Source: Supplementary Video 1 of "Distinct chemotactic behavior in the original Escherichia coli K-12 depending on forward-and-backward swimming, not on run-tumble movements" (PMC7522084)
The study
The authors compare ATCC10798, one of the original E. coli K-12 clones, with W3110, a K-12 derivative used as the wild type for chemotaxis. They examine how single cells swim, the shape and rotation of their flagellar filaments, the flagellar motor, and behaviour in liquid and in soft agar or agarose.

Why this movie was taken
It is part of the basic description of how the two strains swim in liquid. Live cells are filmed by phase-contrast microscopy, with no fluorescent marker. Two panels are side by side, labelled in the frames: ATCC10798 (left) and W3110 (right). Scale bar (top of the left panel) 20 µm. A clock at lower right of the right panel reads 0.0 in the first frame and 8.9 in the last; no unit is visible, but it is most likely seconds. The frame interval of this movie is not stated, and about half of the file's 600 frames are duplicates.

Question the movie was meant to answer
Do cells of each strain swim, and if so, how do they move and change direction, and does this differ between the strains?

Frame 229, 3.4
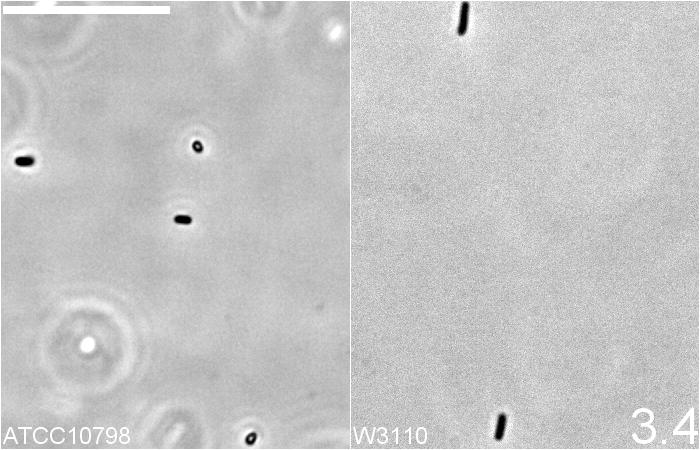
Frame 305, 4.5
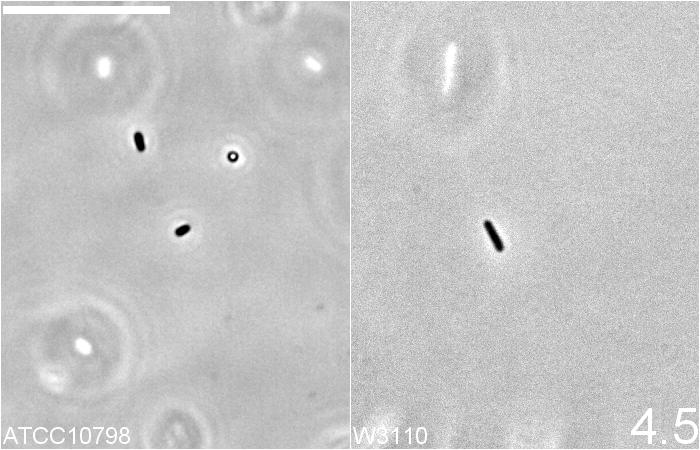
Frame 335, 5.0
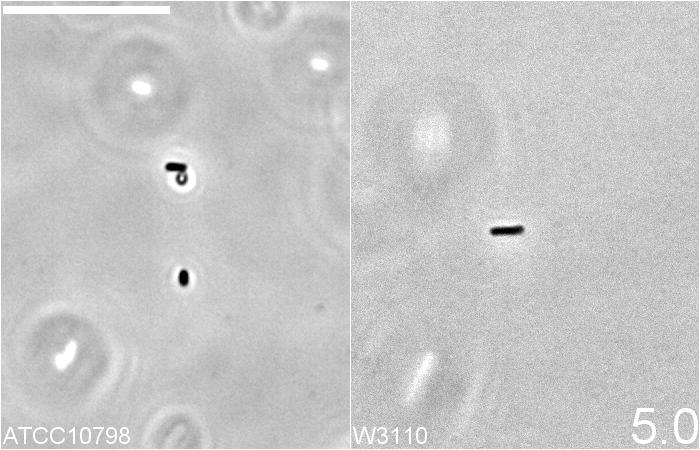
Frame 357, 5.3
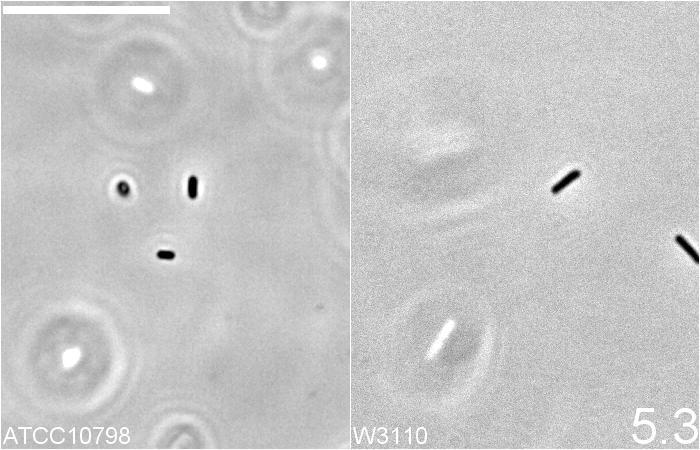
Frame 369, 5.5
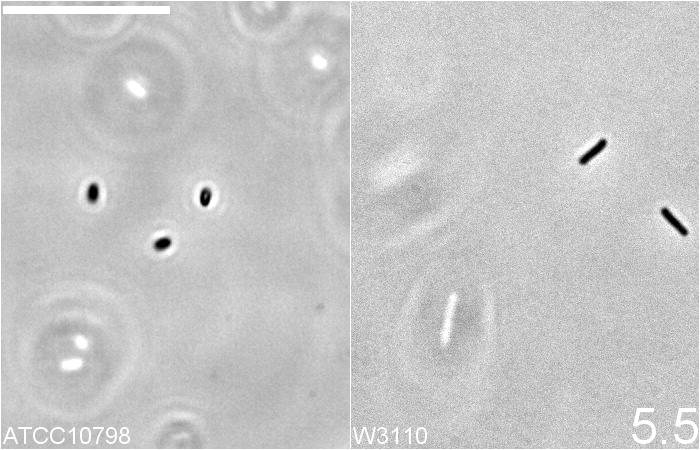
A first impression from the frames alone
ATCC10798 changes course mainly by rapid near-180° reversals, not by ordinary tumbles. Seen: turns of about 140–180° near clock 2.4, 3.8, 4.5, 5.45, 6.0, 6.86, 7.1, 7.9 and 8.26. Several retrace the old path after a slowdown of about a tenth of a second. The body turns over just as much before and after, so the reversal is a change of thrust, not of body pose. Established: E. coli tumbles usually open the bundle and give smaller, broadly spread turns. Inference: motor switching flips the sign of thrust while the filaments stay together, possibly because their helical form does not change with rotation sense. The filaments are invisible here, and one cell supplies most of the events.

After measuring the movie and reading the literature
Original K-12 bacteria sometimes back straight up
One cell of the original E. coli K-12 strain, and a few others less often, swim almost straight back on their path in this movie, which the source paper already reports and explains by flagella fixed in one helical shape.

Three tests the claim needs could not be made: three-dimensional turn angles away from glass, filament imaging through a reversal, and locked motors. A fourth, the comparison of strains within this movie, came out weak.

Ordinary E. coli swim with a left-handed bundle; when motors switch, filaments change shape and the cell tumbles to a new heading. The first reader saw ATCC10798 cells instead back up, and proposed that thrust flips while filament shape stays fixed.

The listed events are real. At all nine times a tracked ATCC10798 cell turns by at least 120°. In 12 of 13 turns of the two clearest cells, swimming slows for only 0.03-0.12 s, and 7 of 13 return within 0.6 µm of the old path. In one cell the body rolls equally fast during and between reversals.

The generalisation is not shown by this movie. Sharp turns are 15 of 26 in ATCC10798 and 4 of 16 in W3110 (p = 0.057; 0.12-0.36 with other settings). One cell supplies 11 of the 15. Without it the remaining ATCC cells do not differ from W3110 (p = 0.36-1.0), and a few W3110 cells also turn nearly back.

Other movies help only partly. In Video 8, N87K flagellin gives 15 of 71 sharp turns against 7 of 127 for wild-type flagellin in the same host (p = 0.002). Yet the repaired strain gives 14 of 99, no different from N87K in my rough tracking, and most N87K turns there are small. In Video 3 one labelled cell swims backward with its short-pitch filament intact but does not reverse. In Video 2 one cell shows filaments on both sides, against 'stay together' as a rule.

The larger samples are in the source paper, and they report the finding outright. The caption of this movie says 180° reversals with the body rolling. Fig. 1d has peaks at 70° and 151°, n = 354, against 34° in W3110, so reversals are about one of two classes rather than the main one. Filament pitch is the same in both rotation senses, motors switch at similar rates, and the flagellin swap was done. W3110 itself reverses in agarose, and swarming E. coli reverse when jammed (PMC7326100).

Seen: near-180° turns, mostly by one cell. Inferred, on the paper's evidence: fixed curly filaments plus motor switching. Nothing is new; the score is low.

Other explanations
Probabilities with the best explanation add to 100%.
1) Bundle opens and re-forms elsewhere (about 4%): untested, filaments invisible. For: many-filament cells bundle poorly.
2) Few filaments rather than shape (about 3% as main cause): 1.8 against 6.5 filaments by EM, possibly partly lost in handling. Against: pSHU61 and pYS10 have 3.1 and 3.2 but different angles.
3) Surface or jamming reversal, as in PMC7326100 (about 3%): no obstacle is seen, but distance to glass is not measured. W3110 itself reverses near 180° in agarose (Fig. 5f, n = 183), so such turns are not unique to ATCC10798.
4) Centroid wobble or tracking artefact (about 2%): most events survive smoothing and both windows, but the weaker ones (track 3) vanish in some settings.
5) Drift: rejected, neighbours move independently.

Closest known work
PMC7522084 (source, opened): same movie, strain, turns and mechanism. Nothing is left as new. 
PMC7326100 (opened at passages): E. coli in swarms reverse by 100-180° with body axis almost unchanged, wild type by motor switching and normal-to-curly change, ΔcheY without switching; same turn, different setting and trigger. 
Known only as cited in these: the curly Salmonella mutant (source ref. 24) and Turner et al. 2010; neither opened.

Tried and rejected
Strain difference from this movie alone: not established, and absent without track 0. SHU102 as a negative control in Video 8: failed, 14% large turns, p = 0.30 against pSHU61. Ficoll test in ATCC10798: no usable track. Automatic scale-bar reading: failed. Duplicate-frame test: none found. Pose explanation: turnover unchanged in one cell. Video 3 as a reversal test: the followed cell does not reverse. Not possible here: 3D angles away from glass; filaments imaged through a reversal; motors locked by cheY or fliG. Six searches found no other open paper on FliC N87K.

